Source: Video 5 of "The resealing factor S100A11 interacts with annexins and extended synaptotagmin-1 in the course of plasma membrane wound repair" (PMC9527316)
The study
The authors use a laser to wound the plasma membrane of single cultured human endothelial cells, and test what the calcium-binding protein S100A11 and its possible partners do in membrane repair.

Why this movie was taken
The cell is an EA.hy926 cell (HUVEC/A549 fusion line) with its S100A11 gene knocked out by CRISPR, transfected to make YFP-tagged normal S100A11. Left panel: YFP-S100A11 (cyan). Right panel, same field: FM4-64 (red fire colour scale), a dye that cannot cross an intact membrane, fluoresces strongly in lipid membranes and can enter through a wound. The buffer contains 2.5 mM calcium. The white triangle marks the wound site, at the cell's edge. Confocal imaging, 1.56 s per frame, 120 frames; the printed clock (min:s) runs from -00:02 to 03:04, with wounding at 0, after the second frame. Scale bar 10 µm according to the matching figure.

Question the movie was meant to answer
After a laser wound, does the distribution of YFP-S100A11 change, where and when, and how does the FM4-64 signal in the same cell behave over that time?

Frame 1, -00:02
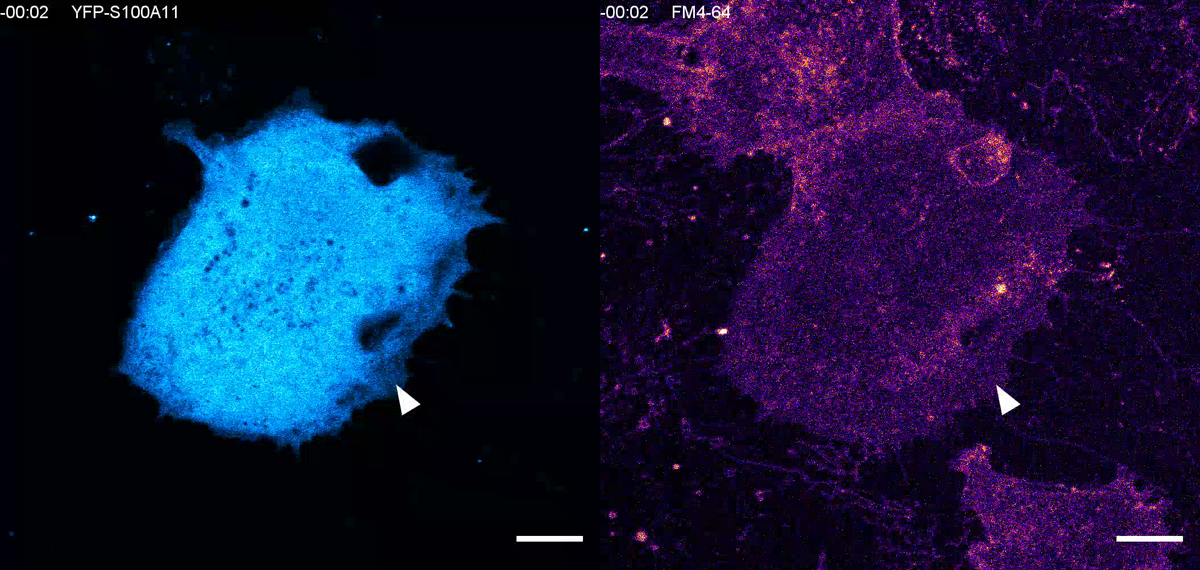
This endothelial cell lives in a tissue lining that is exposed to mechanical stress, so it must be able to reseal tears in its plasma membrane within seconds to minutes. Cytosolic calcium normally sits about ten-thousandfold below the 2.5 mM outside, and a hole lets calcium rush in, acting as both threat and alarm. S100A11 is a small dimeric EF-hand protein. In other work, calcium binding exposes a site for the N-terminal tail of annexins such as A1 and A2, which themselves bind acidic phospholipids, so the complex could bridge or organise membranes at a wound. The laser will test whether S100A11 responds in this way, while FM4-64 reports dye entry and newly exposed membrane.

The cell is still intact and at rest. YFP-S100A11 fills the cytosol almost evenly, with no enrichment at the marked edge, as expected for a soluble, calcium-free pool. It is weaker there probably because the margin is thin. Small unlabelled spots are probably organelles that exclude it; the larger void far from the wound site has an FM4-64 rim, so it is membrane-bounded. FM4-64 stains the cell surface and scattered puncta only weakly, with no local influx. Neighbours stained by FM4-64 lack YFP and are presumably untransfected.

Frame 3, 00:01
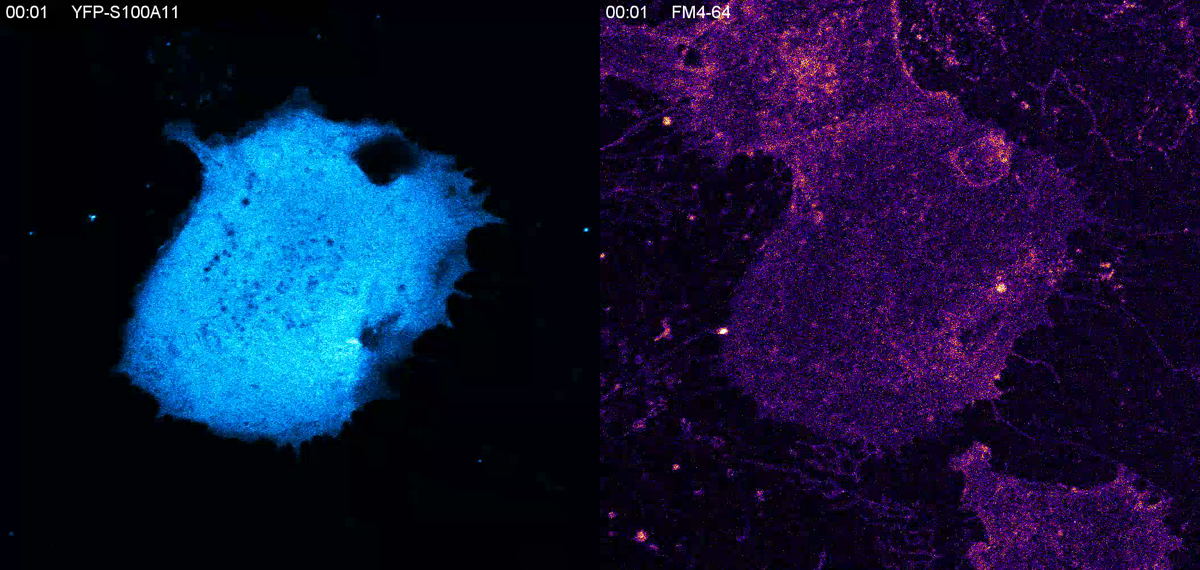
The cell has just been torn, and its S100A11 pool is already redistributing within about one frame, fast enough to fit calcium entering and diffusing inward. YFP-S100A11 stays even until wounding, then falls by about half in the thin margin at the wound and rises in the cytosol behind it. The rise is strongest in a small patch beside the nearby void, roughly 10 µm inward of the marked site. Calcium-loaded S100A11 is probably starting to bind annexins on membranes there, though cytosol displaced as the void narrows could also concentrate it. The loss at the margin is ambiguous: laser bleaching, leakage through the hole, local thinning, or movement of protein inward could all contribute.

FM4-64 nearly doubles across the wounded margin in the same frame, with a bright new spot and fine spikes at its edge, and rises by about a fifth just behind it, while the distant cell body and a neighbour do not brighten. Dye has therefore probably begun to enter and stain inner membranes near the hole, although bunched membrane could add to the signal. The margin is still there, so its loss of S100A11 is not simple retraction.

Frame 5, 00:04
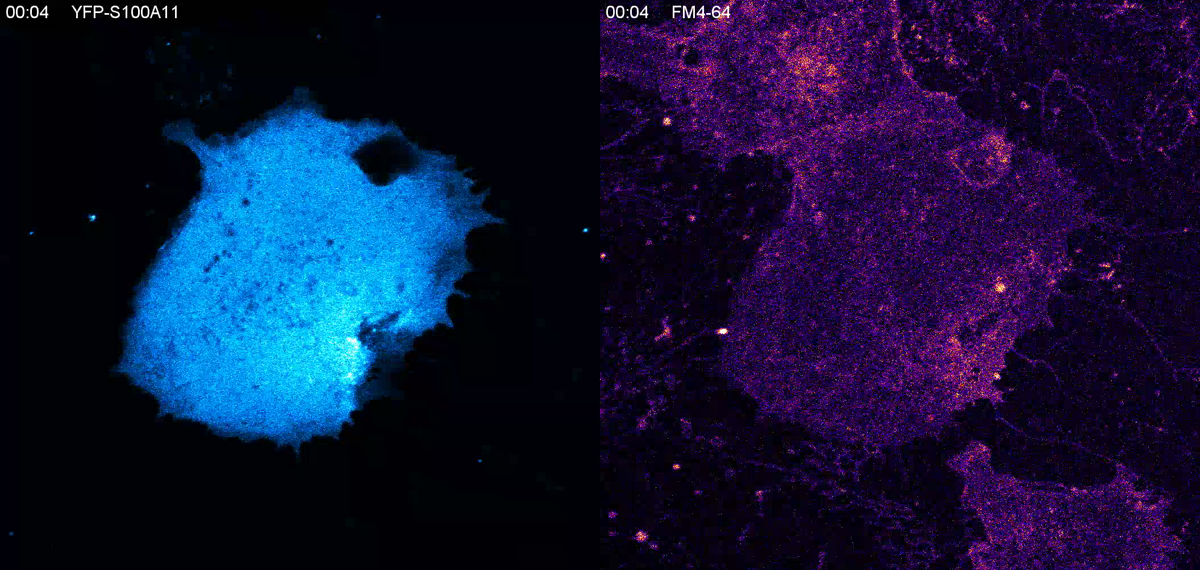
The cell is now gathering S100A11 along a front just behind the wounded margin, probably because calcium is still entering through an open wound. In about 3 s, the small patch of YFP-S100A11 has spread along the inner border of the depleted margin, with a broad, weaker gradient reaching into the cytosol, while the distant cytosol is now about 15% dimmer than before wounding. Nearby soluble protein is probably diffusing in and being held on membranes, perhaps through annexins. Displacement by the narrowing void now explains less, since the build-up extends well beyond it, but local thickening or contraction could still contribute. Dimming far away could reflect recruitment, leakage or bleaching.

FM4-64 keeps rising in the margin and just behind it but not in the distant cell body, so dye is still reaching membranes near the hole and has gone no further. Membrane therefore persists where S100A11 is depleted, so the margin has not simply retracted. The wound is probably still open, although dye that entered earlier could also keep brightening as it partitions into membranes.

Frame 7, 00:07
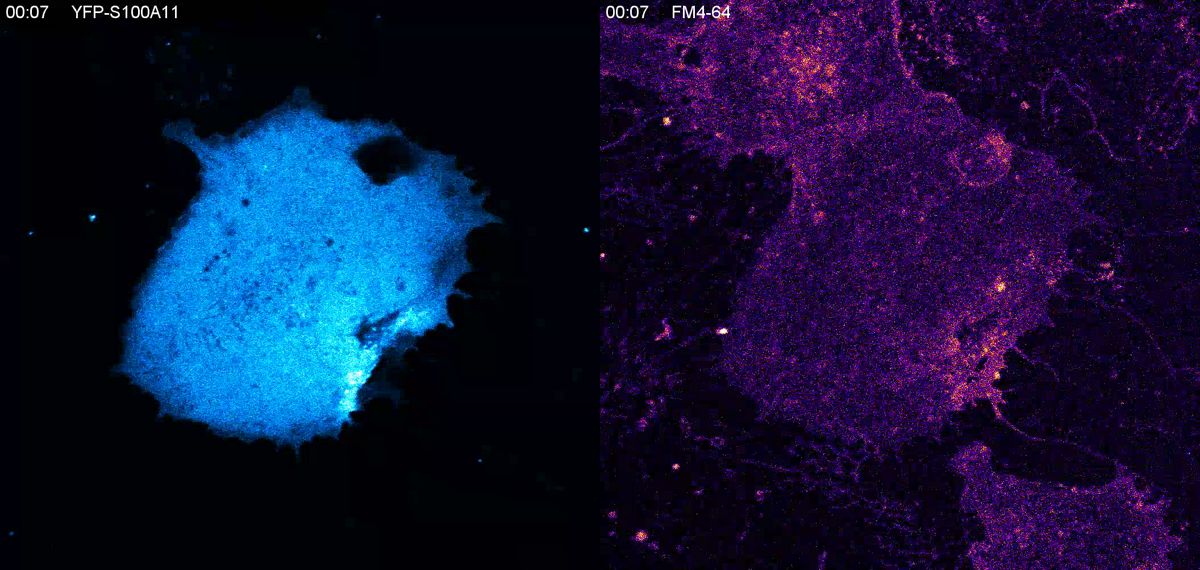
The cell is now concentrating S100A11 into a boundary between the depleted wound margin and the rest of the cytosol. Over these 3 s, the brightest YFP-S100A11 shifts from beside the void toward the margin and forms a sharp outer border, a second bright stretch strengthens on the void's other side, and the void is squeezed narrower. Behind the border the broad rise remains, about 40% above the distant cytosol. Calcium-loaded S100A11 is probably being held on membrane, perhaps by annexins. Local thickening or contraction could add to the signal.

The margin stays depleted of YFP-S100A11, which argues against a single laser bleach as the main cause, since soluble protein should diffuse back in. Leakage, thinning or collapse of the margin, or a barrier forming at the band would fit better. FM4-64 still rises in the margin, becomes more clumped around small gaps that open there, and starts to brighten the base of a long fibre attached to it, without spreading through the cell. Dye is therefore probably also filling the fibre from the damaged margin. The damaged edge may be becoming isolated, but these frames do not prove a seal.

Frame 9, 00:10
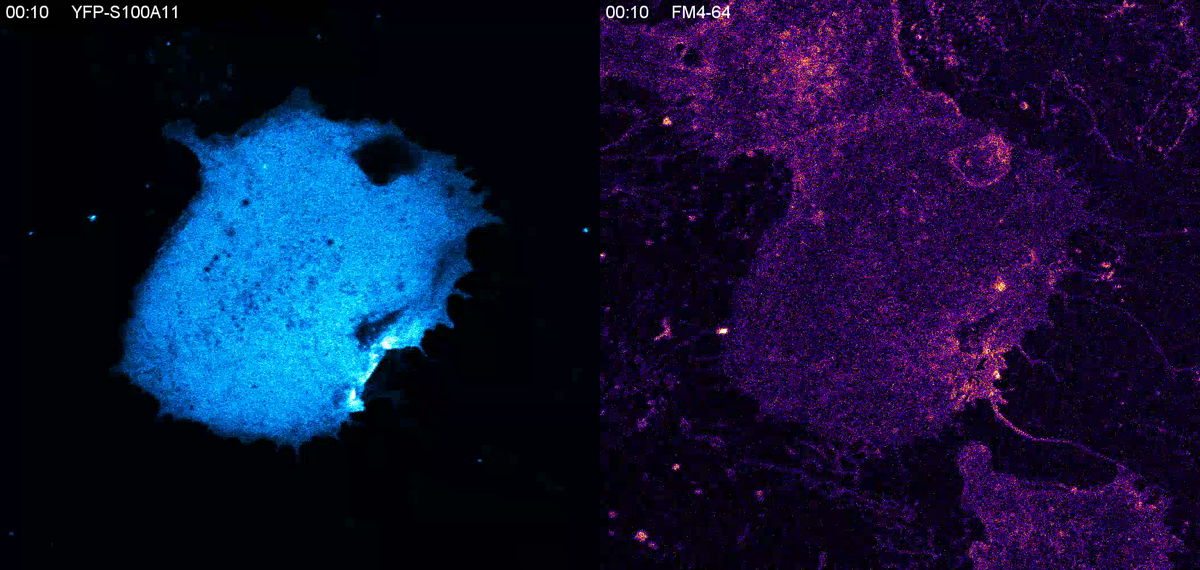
The cell now concentrates S100A11 into a nearly continuous belt along the wound boundary, and the response behind it is only starting to relax. Within about 3 s, the YFP-S100A11 band sharpens into a straight edge linking two bright foci. The rise behind it persists as a weaker plateau some 10 µm deep, about 35% above the distant cytosol, against about 45% at its height. This suggests that calcium is still raised well behind the boundary but that less is entering, so S100A11 is held most firmly next to the damage. Migration of the remaining free protein to the belt could give the same pattern. The straightening probably reflects tension or contraction, perhaps by actomyosin, which could also pack the signal more densely.

Beyond the belt, YFP-S100A11 is almost gone, yet FM4-64 still marks strands and clumps of membrane there. Just behind the belt FM4-64 has begun to fall, while along the fibre dye moves outward several micrometres from its base within about 3 s. A damaged margin still loaded with dye, but increasingly cut off from the cytosol, fits both signals, though neither proves sealing.

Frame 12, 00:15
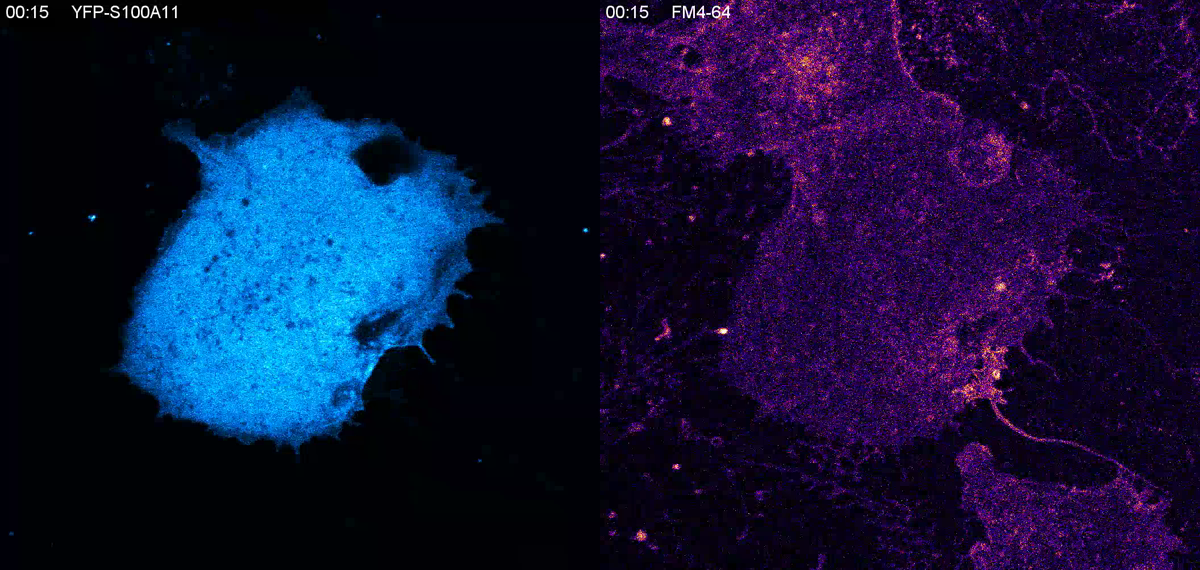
The cell is now letting go of its S100A11 belt, most simply because calcium at the boundary is falling as the cell seals and pumps it out. The release is stepwise. The YFP-S100A11 focus beside the void stays bright at first, then collapses within about one frame to a thin rim and a fine spike, probably a retraction fibre; the focus on the far side follows one frame later, leaving a ring around a small S100A11-poor space, perhaps a vacuole. Calcium was therefore probably raised in separate pockets that cleared at different times. The broad rise behind the boundary fades more smoothly, to about 25% above the distant cytosol. Loss of S100A11 into the medium, or local thinning, could also contribute, because the distant cytosol gains very little.

The emptied margin does not refill, so a boundary outlasts the bulk of the S100A11, which cannot itself be the lasting barrier. FM4-64 stays bright there, gathered into clumms and small rings, and weakens just inside the new edge. It also advances along the fibre, passing about 10 µm from its base, as expected if dye that entered through the margin is spreading into the fibre. Dye held in membrane need not fade after closure, so sealing by now is likely but not proven.

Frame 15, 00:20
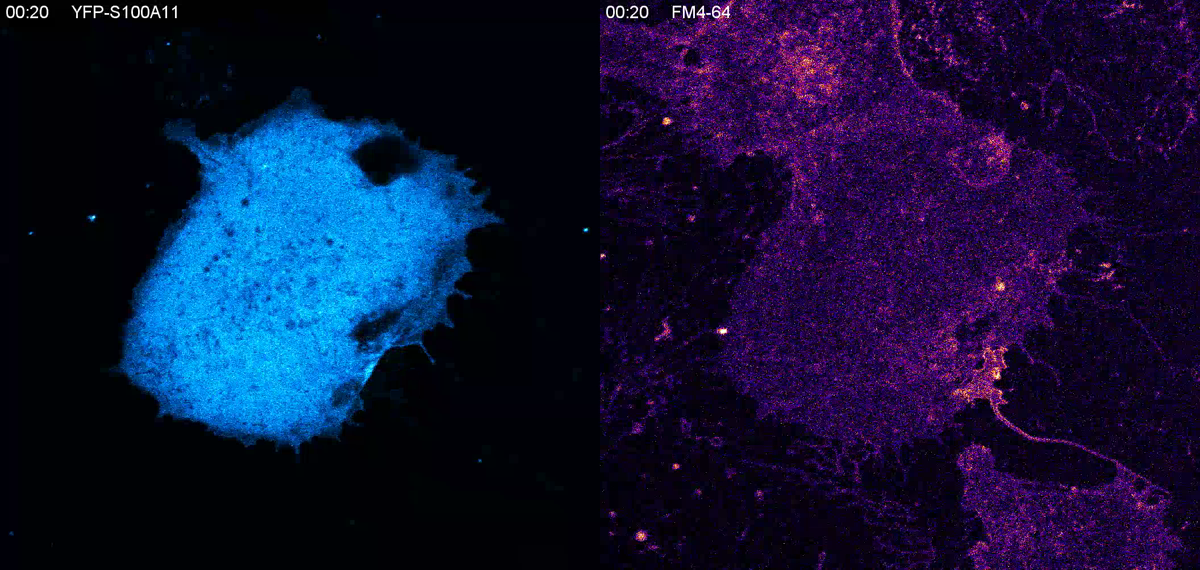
The cell has mostly finished clearing S100A11 from the wound boundary, but it keeps one short stretch of the belt. Along the concave edge between the void and the small ring, YFP-S100A11 holds near a steady brightness for these 5 s, with at most a brief rise at 00:18, while the signal on either side and behind it keeps falling, so the stretch stands out as a wedge. The ring loses its bright outline and leaves an S100A11-poor patch. Release is therefore uneven: a small residual leak could still hold S100A11 on membrane there, or contraction could be folding and thickening the edge; these frames cannot separate the two. The dark void, squeezed narrow while the belt was forming, has widened past its original size, which suggests that cytoplasm beside the new edge is thinning.

FM4-64 stays confined to the clumped membrane just outside this edge, with no clear gain or spread into the cell body, and keeps moving out along the fibre attached to it. The emptied margin remains unfilled. Any remaining leak is therefore probably small, and the cytosol still appears separated from the damaged margin.

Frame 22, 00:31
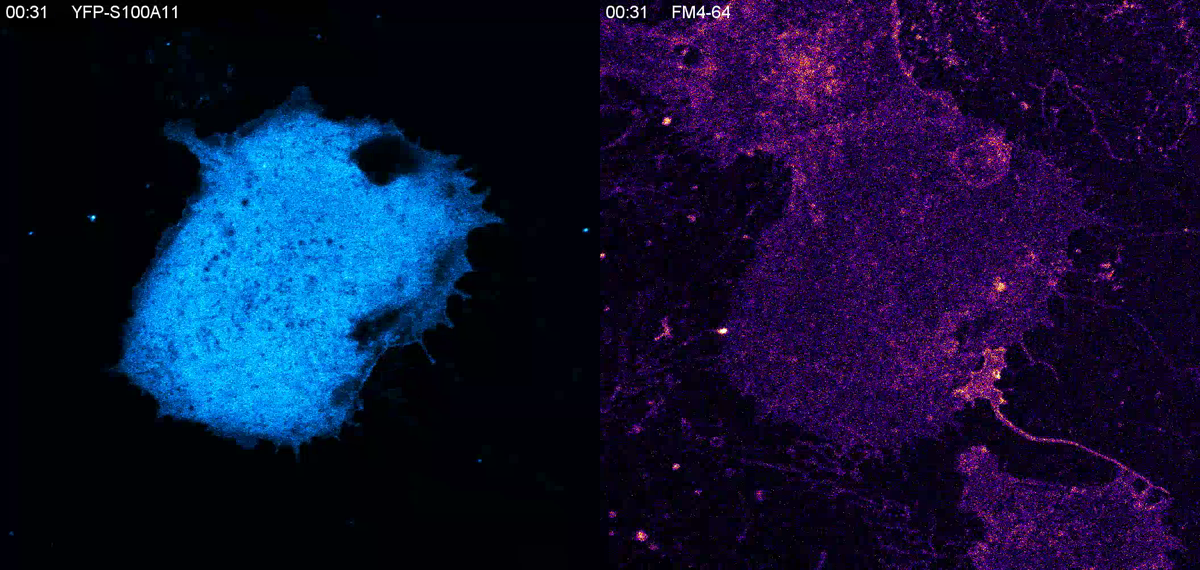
The cell is now releasing its last concentrated S100A11, most simply because a small residual calcium source at the boundary is shutting down. The YFP-S100A11 wedge shortens but stays bright for several seconds, then shrinks to a small focus and finally to a thin rim, a more gradual loss than the earlier one-frame collapse of the large foci. The outer outline of the concave edge shifts by well under a micrometre as the signal goes, so protein coming off membrane probably explains most of the loss. The cytoplasm beside the edge is also thinning, however: the void is now about twice its original dark area, and the strip behind the edge is dimmer than the whole-cell loss alone would make it. Unfolding or thinning could therefore contribute.

The boundary again outlives the S100A11 on it: the margin beyond stays empty, and the total YFP-S100A11 of the cell, which fell by roughly 15% while the wound was presumably open, has stopped falling. FM4-64 remains in the clumped membrane outside the edge, and its haze just inside has weakened toward its starting level. Together these favour a sealed, recovering cell, but calcium itself is not measured here.

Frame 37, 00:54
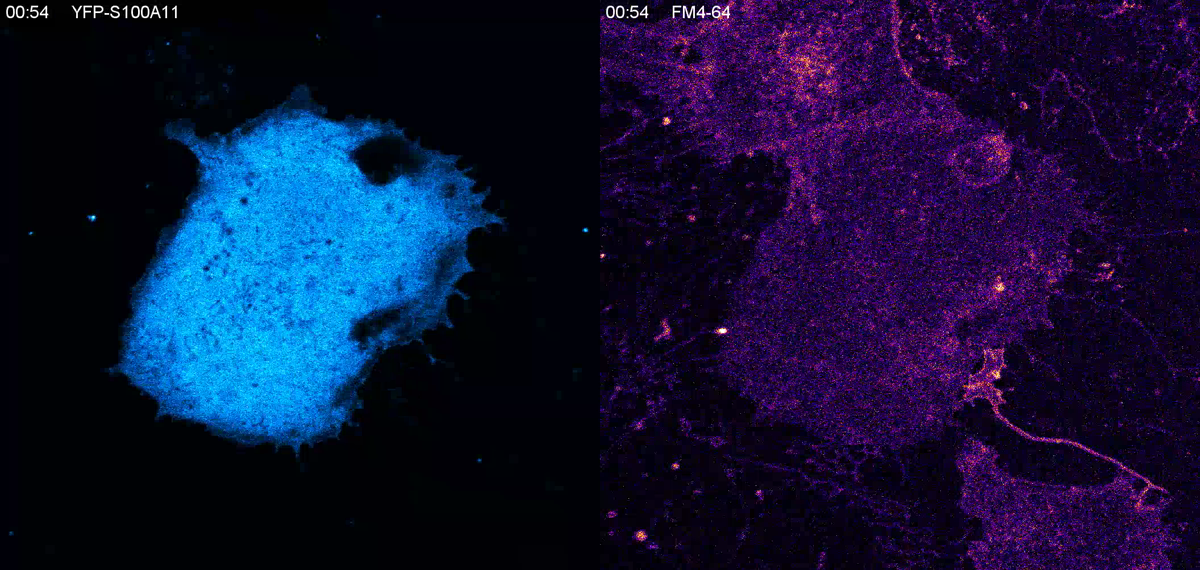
The cell is no longer mounting a visible S100A11 response and is now pulling apart from its damaged margin. Over these 23 s, the last thin rim and fine spike of YFP-S100A11 fade, while the S100A11-poor patch beside the boundary loses its ring shape and blends into a dim strip about a micrometre wide along the edge. Nothing is newly recruited. This fits calcium near the boundary staying too low to hold S100A11 on membrane, while the edge thins and draws back slightly through slow cytoskeletal remodelling. The cytosol keeps its signal, which argues against a continuing large leak.

FM4-64 does not spread into the cell body. Between the new edge and the clumped membrane outside, FM4-64 drops until a dark gap separates them, darker than the cell itself. The remnant, still attached to the long fibre, shrinks only slightly, and YFP-S100A11 does not return to it. The fibre is now stained almost evenly along its length. The remnant therefore looks increasingly like an excluded piece of the damaged margin, though a thin membrane link to the cell could remain. Lasting separation supports a seal that no longer needs concentrated S100A11, but not how that seal was made.

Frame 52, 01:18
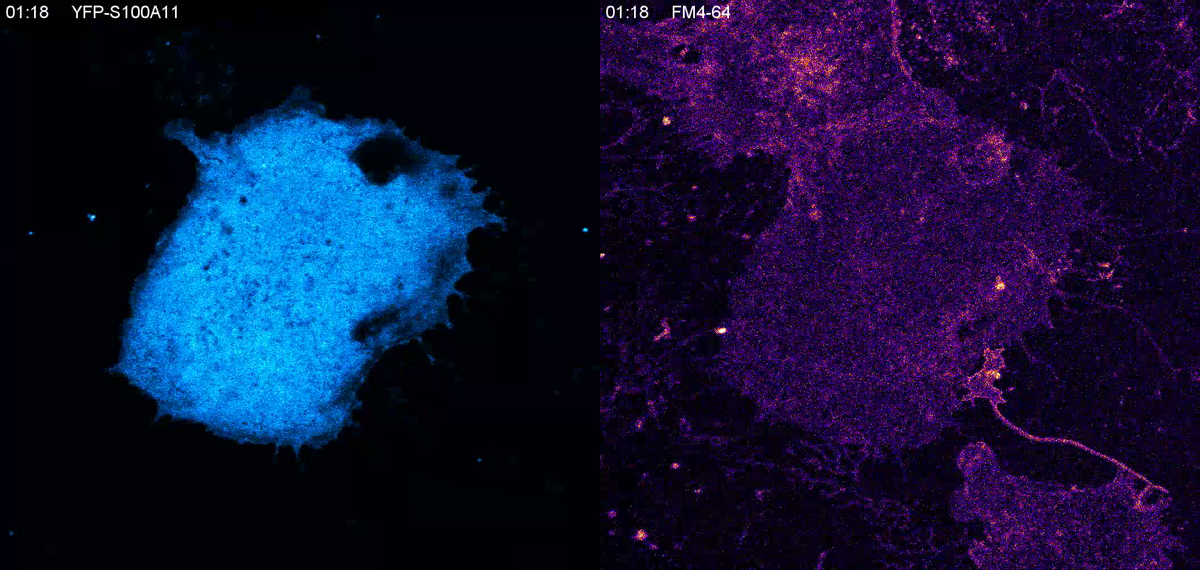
The cell stays in its quiet, recovered state and changes little at the new edge. Over these 24 s YFP-S100A11 gathers nowhere along the boundary, so calcium there probably remains too low to hold it on membrane. The void narrows slightly. The S100A11-poor strip along the wound edge does not measurably refill, and neither the concave wound edge nor the scalloped margin beside the void advances. The thinned region is therefore being held rather than rebuilt, although slow movement of cytoplasm around the void has begun.

FM4-64 again does not spread into the cell body. The remnant outside the edge keeps nearly the same size and slowly dims, while the dark gap between it and the cell persists. Dye may be leaving the remnant's membrane or bleaching there, although a neighbour hardly dims over the same time. YFP-S100A11 still does not enter the remnant. Continued separation without renewed S100A11 recruitment favours a stable seal, though a thin membrane tether remains possible.

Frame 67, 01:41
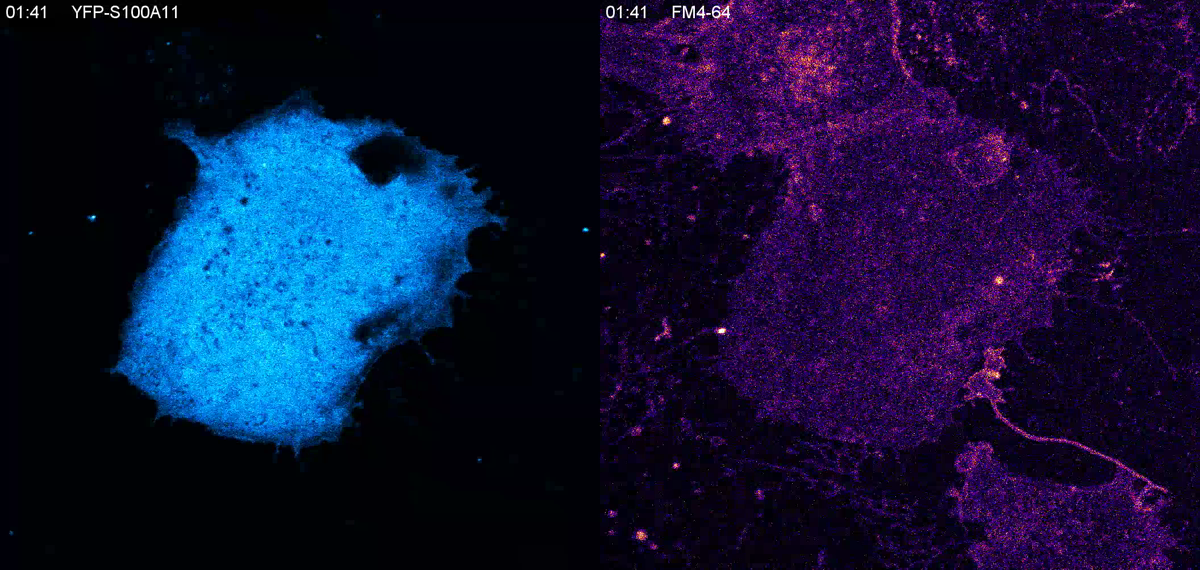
The cell remains in quiet recovery and begins to respread the margin beside the void. Over these 23 s YFP-S100A11 forms no new focus or belt, so calcium there has probably stayed too low to hold it on membrane. The scalloped edge flanking the wound starts to move outward between its small spikes, gaining about 3 µm², while the concave wound edge itself stays put; new actin assembly probably drives this, much more slowly than the calcium-driven recruitment. The void narrows further. Deeper in the cytosol, several small spots and short threads that exclude S100A11 stand out more clearly. They are probably vesicles or mitochondria moving into the focal plane; because the whole cell brightens by a few percent, a small focus shift could also reveal them.

FM4-64 shows no spread through the cell body, and the remnant outside the edge barely changes shape. It still excludes YFP-S100A11. The separation is holding without a visible S100A11 belt, which supports a stable seal, although dye alone cannot exclude a very small leak.

